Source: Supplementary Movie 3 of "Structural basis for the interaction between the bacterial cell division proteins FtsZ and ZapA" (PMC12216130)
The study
The authors use cryo-EM and high-speed atomic force microscopy (HS-AFM) on purified Klebsiella pneumoniae proteins to examine how FtsZ, the tubulin homolog that polymerizes into protofilaments, interacts with the FtsZ-associated protein ZapA.

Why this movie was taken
It is the FtsZ-only view for experiments in which FtsZ is first adsorbed onto mica and ZapA is added later. The text cites it for FtsZ without ZapA. It is a single wide-field panel, filmed in buffer at room temperature in tapping mode; there are no cells and no fluorescent labels. The orange scale is AFM topography, brighter meaning higher; the dark background is the mica. Images were tilt-corrected and smoothed. The nucleotide is not stated for this movie. Frame rate 2 fps (0.5 s per frame), played at 5x; printed clock 0 to 18 s; scale bar 50 nm. Dark strips at the frame edges hold no image and change sides between the first and last frames; the paper does not explain them (possibly drift correction).

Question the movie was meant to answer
How do FtsZ protofilaments alone behave over time on the mica surface?

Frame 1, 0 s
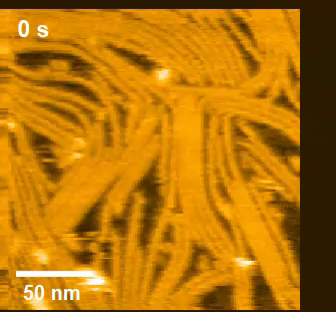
FtsZ, the bacterial tubulin homolog, has already polymerized here and carpets the mica as a dense, branching-looking network of protofilaments. From other work, FtsZ subunits bind GTP and join head to tail, and each GTP pocket is completed by the next subunit. Hydrolysis weakens these contacts, so filaments can turn over and treadmill. In cells, membrane-anchored protofilaments form the Z ring, which ZapA helps align and crosslink. With ZapA absent, this movie asks what FtsZ does alone, adsorbed on a surface. The nucleotide is not stated, so active turnover cannot be assumed.

The thinnest strands lie roughly 6-7 nm apart, consistent with single protofilaments side by side. Others merge into bands nearly 20 nm wide, probably several protofilaments packed too closely for the tip to separate. FtsZ can therefore align laterally without ZapA, though crowding and mica adhesion probably help. Filaments run straight in some bundles and bend smoothly in others, showing their flexibility, and bundles splay and meet at junctions around patches of bare mica. The fairly even height suggests mostly one layer. A few taller spots may be extra protein or overlapping filaments, and streaks within gaps suggest loosely held material moving during the scan. One frame cannot show whether filaments grow, shrink or slide.

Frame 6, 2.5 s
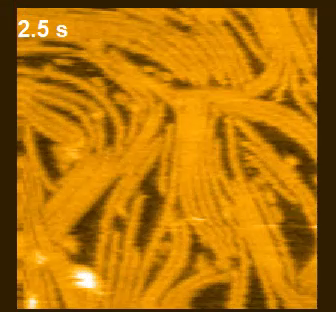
FtsZ protofilaments are shifting sideways within a network whose overall layout persists. The clearest change is in the central trunk. Its lower half was a mostly smooth band at first, but from about 1.5 s it appears as a fan of separate strands about 6 nm apart. This supports the earlier guess that such bands are closely packed protofilaments. On the trunk's right, the lower gap closes as neighbouring strands come together, and by 2.5 s a wider gap has opened higher up. Strands therefore seem to separate in one place and pack together in another, as expected if lateral contacts are weak and filaments bend. Thermal motion probably drives this, though the scanning tip may help.

The tall spot above the main junction fades from 2 s and is absent at 2.5 s, when the bare patch beside it enlarges; loosely held protein has probably shifted or detached, though one frame cannot tell which. A compact particle, possibly a small FtsZ oligomer, sits in the upper gap right of the trunk from 1.5 s. In the upper-left arcs, gaps also change shape at 2.5 s, but one frame cannot show whether filaments broke or moved. No filament end can be followed growing or shrinking, so treadmilling is not shown.

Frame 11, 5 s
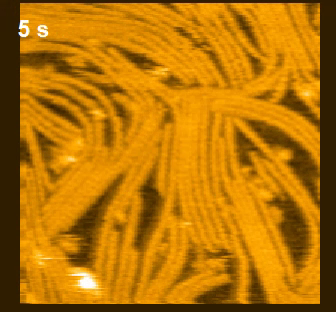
FtsZ protofilaments keep redistributing sideways, and the gap that had opened beside the central trunk by 2.5 s proves transient. It is still open at 3 s, but by 3.5 s strands occupy it. From 4 s the trunk's right side is a row of separate, fairly evenly spaced strands, beside a narrower smooth core. Filaments probably peeled from the packed core into free space, although a filament arriving from solution cannot be excluded. Opening and refilling within about a second fits weak, reversible lateral contacts, with no ZapA to crosslink neighbours.

Below the trunk, FtsZ loses polymer locally. A gap opens across the strands' path at 4.5 s, and the thin bundle running on beneath it narrows from about 11-12 nm to about 8 nm by 5 s, as if one of its two protofilaments detached or shifted away. The upper sheet also splits between its strands at 5 s. To the trunk's right, blurred material gives way to a few parallel strands with apparent ends, beside a ragged, changing border, so loosely held ends probably move there faster than the scan can follow. Tall, streaky material is back above the main junction from 4 s, so its earlier fading was not a permanent loss. The main junction and thick bundles persist, and treadmilling remains unshown.

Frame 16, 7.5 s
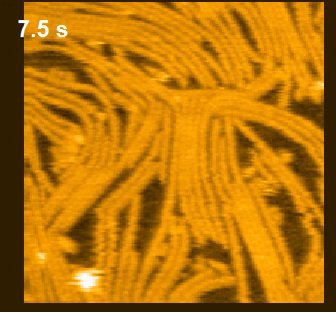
FtsZ protofilaments keep swapping neighbours, and the loosening now reaches a thick bundle that had looked stable. The broad diagonal bundle left of the trunk was largely a smooth band at 5 s. By 7.5 s strands are resolved along its lower part, and the cleft on its trunk side has lengthened toward the junction, probably because filaments separated progressively along their length. The upper-left arcs regroup faster: a long gap along their outer side at 5.5 s is mostly closed by 6 s, then shorter gaps form elsewhere. Such reversals favour bending and weak lateral contacts over net loss of polymer.

Below the trunk, a small streaky gap becomes a clearer bare patch from about 6 s. Strand tips there may have shortened, detached or swung aside, so this is not evidence of treadmilling. Right of the trunk, parallel strands sharpen at 6.5 s and blur again by 7.5 s, supporting the earlier idea of loosely held, mobile ends.

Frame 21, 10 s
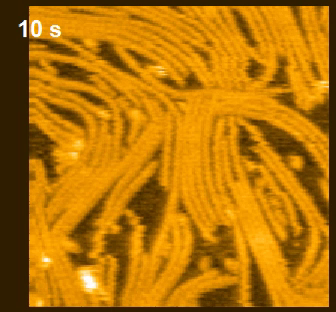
FtsZ polymer now seems to be gained in one place and lost in others, beyond the sideways rearrangement seen before. The bare patch right of the trunk stays open through 8.5 s. At 9 s short, curved pieces appear inside it, and by 10 s most of it holds thin strands lying roughly parallel to their neighbours, the outermost with a free end. Short FtsZ oligomers probably landed from solution or came off nearby ends, then aligned and perhaps joined end to end, though neighbouring filaments may also have swung in. The compact particle in the adjacent gap has been visible on and off since 1.5 s, so it need not be a new arrival.

Left of the trunk's base, two strands running down from the branch break in turn. The inner one is cut at 9 s and has a gap of about 17 nm by 9.5 s; the outer one turns streaky at 9.5 s and is interrupted at 10 s. Fragmentation fits better than steady shortening from one end, but the tip may contribute. At the trunk's base, strand tips that held position from 6 to 8 s recede by about 7 nm, so ends may be losing subunits or sliding back. Near the main junction, strands bridging to the upper sheet part from their old path, and one runs straight sideways, parallel to the scan streaks, so it may be mobile or dragged. Treadmilling remains unshown.

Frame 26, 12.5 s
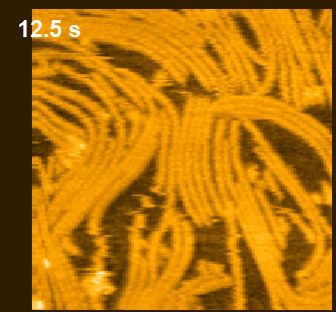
FtsZ protofilaments now lose long-lived connections, so the network is breaking up locally as well as swapping neighbours. At the main junction, the strands bridging the left arcs to the trunk's top still cross at 11 s, part at 11.5 s and leave a clear gap by 12 s. The arcs then curve down the trunk's left side, while a long bare patch opens between them and the upper sheet by 12.5 s. Bent filaments probably broke at weak subunit contacts or peeled away and relaxed; hydrolysis or the tip could contribute.

Left of the trunk, the interrupted outer strand is already continuous again at 10.5 s, too fast for slow regrowth and probably reflecting realignment or annealing of its pieces, while the inner strand's severed lower piece is gone. The two-stranded branch above holds until 11.5 s, turns streaky at 12 s and is largely gone by 12.5 s. Its cleft with the thick bundle closes, so some polymer probably joined that bundle, while fragments remain in the gap.

Right of the trunk, the inner pieces gained by 10 s thin from 11 s, but the outermost strand persists with its free end. The compact particle shifts at 12 s and is beside the arch's edge by 12.5 s. Trunk-base tips recede a further 4-5 nm to a level front at 11.5 s and then pause. This retreat is directional, but without the opposite ends it could be shortening or sliding, so treadmilling is not shown.

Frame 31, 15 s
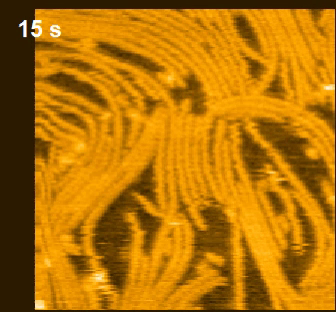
FtsZ protofilaments are now exchanging polymer mainly at exposed ends and breaks. The strands at the trunk's base, level at 12 s, resume their retreat from 12.5-13 s, turn ragged at 13.5 s and stay shorter, leaving one projecting into an enlarged bare patch. By 14.5 s most tips have receded about 11 nm and some nearly 20 nm. With a 4.4 nm subunit repeat (PMC10333351), that is roughly 2-4 subunits each, so subunits or short fragments probably came off. Without matching growth at the opposite ends this does not show treadmilling.

Right of the trunk, the strand with a free end keeps its tip in place, apart from a streaky frame at 14 s, until 14.5 s. By 15 s the tip lies about 9 nm farther along, by subunit addition, annealing or sliding. Its switching between sharp and streaky, like that of a short branch left of the trunk, fits loosely held ends swinging within half a second. The outer strand of the left bundle, offset and streaky at 12.5 s, settles into a smooth curve from 13 s as a continuous filament.

The left arcs fray near the trunk from 14 s. A strand from the upper sheet crosses the gap above the trunk at 14-14.5 s but is gone by 15 s, so broken connections can re-form briefly. The compact particle, or one like it, is back near the arch from 14 s.

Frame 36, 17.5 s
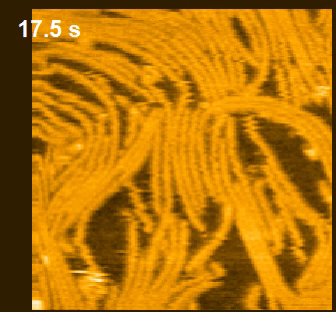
An FtsZ protofilament breaks, swings and is captured by another bundle, the clearest remodelling event so far. The thin strand running down beside the thick bundle right of the trunk is intact at 15 s. By 15.5 s it is severed, with streaks at the break and a separate lower piece, which leans toward the thick bundle from 16 s. The upper part bends toward the bundle below the trunk, its tip still streaky at 16-16.5 s. By 17 s it spans the gap, and by 17.5 s it meets that bundle as a smooth curve. A weak subunit contact probably failed, perhaps through hydrolysis or tip force, and lateral contacts then held the free end. The tall spot at its pivot is highest at 16-17 s but was there on and off since 10 s, so it may be extra protein or an overlap that anchors the strand as well as a strained bend.

Left of the trunk, the short branch loses its link to the trunk base by 17 s and hangs from the thick bundle, while a neighbouring strand leans across to the left bundle at 16.5-17 s and returns. Above the trunk, a strand again bridges to the upper sheet from 16 s. Right of it, the free end creeps on by roughly 5-6 nm, as growth or sliding. Polymer can thus move between bundles by pivoting, which needs neither growth nor treadmilling.

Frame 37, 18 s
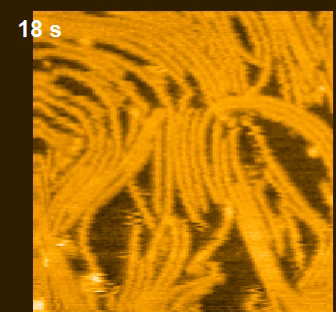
FtsZ protofilaments stay mobile to the last frame, mostly by bending and loosening at free ends. The strand captured below the trunk remains attached as a smooth curve, so the transfer lasts at least another half second, with the tall spot still at its pivot. The short branch left of the trunk straightens and seems to touch the trunk base again, so its lost link may be reversible. The neighbouring strand's upper tip and one trunk-base tip turn streaky, while the free end right of the trunk lies farther along still, 16-18 nm beyond its place at 14.5 s. It may have gained about four subunits, or the strand may have slid. The left arcs regroup, with one gap shrinking as another widens toward the upper sheet, and a strand still bridges that sheet to the trunk's top. Under the arch, strand tops that were already ragged at 17.5 s stay so and may be detaching.

Over 18 s, FtsZ alone forms aligned bundles whose main layout survives while individual filaments split, break, shorten, extend and rejoin. Weak lateral and subunit contacts probably explain this. Some ends retreat or advance over seconds, but never demonstrably on the same filament, so treadmilling is not shown. Without the nucleotide stated, hydrolysis cannot be separated from thermal or tip-driven change.

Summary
FtsZ polymerizes head to tail into flexible protofilaments. On mica, without ZapA, they lie mostly in one layer as aligned, bending bundles, probably held by weak lateral contacts and by adhesion to the surface. From 1.5 to 5 s the smooth central trunk resolved into separate strands, while gaps opened and refilled within about a second. The first local loss came at 4.5-5 s, when the bundle below the trunk narrowed by about one strand. By 9-10 s thin pieces occupied a bare patch right of the trunk, probably landed oligomers or shifted filaments; the inner ones later thinned, but the outermost stayed. From 9 s breaks became more prominent: two strands of the left branch were cut, the outer one continuous again by 10.5 s, and the links between the left arcs and the trunk's top parted by 12 s. Trunk-base tips receded in steps, about 28 nm in all from 5 to 14.5 s, while one free end right of the trunk advanced 16-18 nm from 14.5 to 18 s. Between 15.5 and 17.5 s one filament was severed, swung and joined another bundle. Bare mica rose from about 12-14% of the field to 18-19% from 12.5 s and then levelled off, yet the upper sheet, the arch and the thick bundles survived.

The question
The movie answers partly. It clearly shows that FtsZ alone forms aligned protofilaments that stay mobile: overall bundle layout lasts 18 s while individual strands separate, regroup, break and reattach. The frames from 0 to 5 s show splaying, 9 to 13 s breakage and apparent repair, and 15 to 17.5 s transfer between bundles. Alignment therefore does not require ZapA, at least on crowded mica. The movie's caption attributes the fluctuations to diffusion, which fits the sideways motion, but diffusion along the surface does not by itself explain severing. Fragmentation, annealing and bundling have been seen by AFM before, and treadmilling has not been seen that way on mica (PMC7914567). Here ends retreat and advance on different strands, so treadmilling is not shown, and sliding is not excluded. The nucleotide is unstated. Thin filaments fit GTP or the slowly hydrolysed GMPCPP, since in solution this FtsZ formed tubes without added nucleotide or with GDP or GMPPNP (PMC10333351). Tip force cannot be separated from thermal motion or hydrolysis. By itself, this movie cannot show what ZapA changes.

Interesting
First, a severed filament pivoted into another bundle (15.5-17.5 s). Bundles might remodel by capturing broken ends, without new growth. The transfer is clear but seen once, and its cause is uncertain. Varying tip force and comparing GTP, GMPCPP and a hydrolysis-deficient mutant would test it.

Second, splayed trunk strands keep a fairly regular spacing of about 6-7 nm (5-18 s). This could reflect weak lateral contacts, the disordered C-terminal tail, which solution studies implicate in bundling (PMC6566678), or simple crowding. The spacing is fairly certain, its origin a guess. Linker truncations, different salt concentrations and sparser coverage would help.

Third, loss seems concentrated in strands bordering bare mica (from 4.5 s), while the dense sheet opens and closes gaps but ends little changed. Neighbours may protect filaments or hold broken pieces in place. Confidence is low, because breaks inside dense bundles are harder to see. Break rates could be counted against neighbour number, with and without ZapA, over repeated movies.

